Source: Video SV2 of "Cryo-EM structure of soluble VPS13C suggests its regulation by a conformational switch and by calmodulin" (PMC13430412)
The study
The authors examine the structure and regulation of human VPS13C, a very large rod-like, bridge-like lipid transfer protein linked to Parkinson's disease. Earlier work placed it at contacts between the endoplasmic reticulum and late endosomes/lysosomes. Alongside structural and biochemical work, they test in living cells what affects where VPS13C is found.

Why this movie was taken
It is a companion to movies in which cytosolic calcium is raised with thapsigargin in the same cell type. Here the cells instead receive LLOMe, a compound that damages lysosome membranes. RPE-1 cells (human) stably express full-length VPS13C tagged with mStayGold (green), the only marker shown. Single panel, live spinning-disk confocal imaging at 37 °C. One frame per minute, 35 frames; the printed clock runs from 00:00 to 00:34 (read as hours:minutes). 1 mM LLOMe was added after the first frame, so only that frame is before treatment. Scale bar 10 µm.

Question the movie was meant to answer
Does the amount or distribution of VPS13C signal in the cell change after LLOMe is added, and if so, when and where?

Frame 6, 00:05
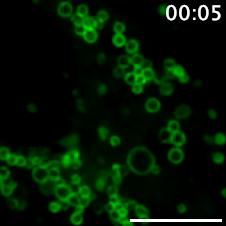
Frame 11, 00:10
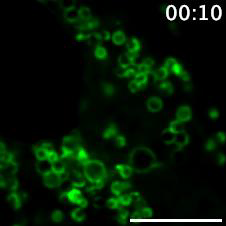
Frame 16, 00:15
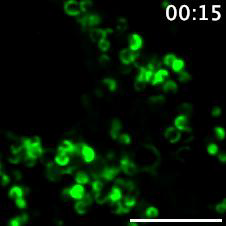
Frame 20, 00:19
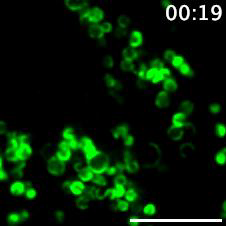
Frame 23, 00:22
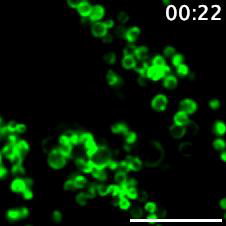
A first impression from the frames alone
VPS13C responds in two steps: complete rims break up and total signal dips, then dense coats build as the cytosolic haze disappears. Seen: rims stay complete to about 00:07, open into thin arcs by 00:10-00:11, and total in-section signal falls to about three-quarters by 00:14 (earlier notes). From about 00:12-00:13 selected organelles become intense, while the faint haze fades and is almost undetectable by 00:19. Known: in other cells LLOMe recruits VPS13C from the cytosol to lysosomes. Inference: simple recruitment predicts a steady rise, so the early dip suggests that the starting contacts are remodelled or lost before a second, denser binding mode is loaded. A focus drift around 00:11-00:12 could create part of the dip, and the haze lies near the display's black level.

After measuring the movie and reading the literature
VPS13C rings break up before the main recruitment
In one cell given a lysosome-damaging drug, many existing rings of the lipid-transfer protein VPS13C dimmed or opened into arcs at about 8-14 minutes without a clear fall in total signal, and only then did the cytosolic pool fade and the overall lysosomal signal rise.

Three things cannot be tested here: whether lysosome membranes themselves change (no LAMP1 or ER marker), whether vehicle-treated cells do the same at 8-20 min, and which part of VPS13C holds it (no mutants). One cell in one plane is shown.

RPE-1 lysosomes already carry VPS13C rings before LLOMe. The question is whether damage adds to them or first disturbs them.

They are disturbed. Of 28 rings followed from frame 8, 14 lost more than 30% of rim signal within 5 min and 16 within 6 min; from frame 3 the figures were 6 and 4 of 29. Open rims rose from 1 of 29 to 9 of 28 at 5 min. Closed rings fell from 14-18 to 3. Tracking is imperfect: in the thapsigargin movie 2-3 of 9-13 rings also counted as lost and up to 4 as open, and the differences from LLOMe are not significant. The stronger control is therefore the earlier window of the same cell, supported by the stable total ring count in the thapsigargin movie.

Followed by eye, 3 of 6 right-hand organelles thinned to arcs and later refilled, one dimmed briefly, one brightened as a C, and one left focus. The clearest ring fell from 70 to about 11 grey levels in 3 min at near-constant radius and returned to 73 by frame 35. The bright C shows that arcs can accompany gain as well as loss.

The claimed fall of total signal to three-quarters is wrong. The mean is flat through frame 14-15 and then rises about 1.7-fold by frame 29; thresholded sums stay at 0.94 or above, and only area shrinks. Signal becomes more uneven (CV 0.53 to 0.77), but gaining rings do not become more common (8 of 28 against 10 of 29), so transfer from one lysosome to another is not shown. The haze holds to frame 13-14 and is nearly gone by 19-20, as the sum rises; its size is hidden by black clipping.

I put real rim loss or reorganisation before net recruitment at 0.65. ER re-wrapping, lysosome deformation and focus remain live. An anchor handover is only inferred, at 0.15: it is suggested by ATG2C-mutant VPS13C leaving stretched lysosomes, VAB shedding and BLTP3A leaving and returning.

The paper shows stills at 0 and 34 min and reports additional recruitment. That endpoint is right, but the intermediate stage is not described. Volumetric imaging with LAMP1 and an ER marker, with vehicle and ATG2C-mutant controls, would decide it.

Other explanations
1. Lysosomes deform, tubulate, cluster or move, so any rim marker breaks up. For: crowding; no LAMP1; clusters are compacting in frames 12-18. Against: A, B and D persist and refill. About 0.25 as main cause.
2. ER moves from patches to full wrapping and VPS13C follows the contact area, with no change of anchor. Fits arcs, flat total, refill and E's bright C. Not separable here; about 0.35, a sub-case of the best reading.
3. Focus or axial movement. For: C leaves focus at frames 13-18; the top half loses about 15%. Against: normalised sharpness rises 0.17 to 0.23; one-sided arcs on A and B. Sole cause about 0.1.
4. Asynchronous recruitment alone making dim rims look broken. Against: absolute rim values fall on 14-16 of 28. About 0.05.
5. Bleaching or display scaling. Against: sum flat then up 1.7-fold. Saturation is near 0 to frame 12, about 0.4-0.6% at 14-15 and about 1% later, so bright coats and possibly the flat total are slightly underestimated; black clipping hides the cytosolic pool. About 0.03 for rim loss.
6. Tracker or motion error. The control rates (about 22-27% loss) show its size; it can account for some of the 50-57% but not the eye-followed cases.

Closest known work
Nearest: PMC13328759 (opened, passages). Same: VPS13C has a tension mode (VAB) and a damage mode (ATG2C); ATG2C-mutant or PH-lacking protein leaves bead-stretched lysosomes on LLOMe. Differs: wild type is not reported to leave; native recruitment plateaus at 5 min.
PMC12081312 (opened, passages). Same: LLOMe, RPE1, full-length recruitment with cytosolic depletion; VAB and C-terminal fragments are shed, attributed to ER coverage. Differs: no prior loss or arcs of full-length protein in the passages; its figures and videos were not viewed.
PMC12583604 (opened, passages). BLTP3A leaves lysosomes within minutes and returns through mATG8, RPE-1 and A549; different protein.
PMC12642616: preprint of the source, search hit only.
Left as new: the transient dimming and one-sided opening of existing wild-type VPS13C rims before net recruitment, in one cell.

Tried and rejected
Total-signal dip: rejected. Transfer between lysosomes: my first version implied it; gaining rings do not increase (8 of 28 v 10 of 29), so it is withdrawn as a claim. The upper-right box (514 to 1631) and one tracked neighbour do gain, but organelles move through boxes. Tile gain/loss: 10 and 10 of 36 over 7 min, not distinguishable from thapsigargin (5 and 10 of 34). Per-ring comparison against thapsigargin not significant (p 0.25-1.0). Automatic tracks catch bright neighbours (A, frames 18-30); 28-ring tracks were not all checked by eye. Late windows lose 3 of 13 and 4 of 15. Haze size clipped. Searches for early loss or arcs of VPS13C found none.

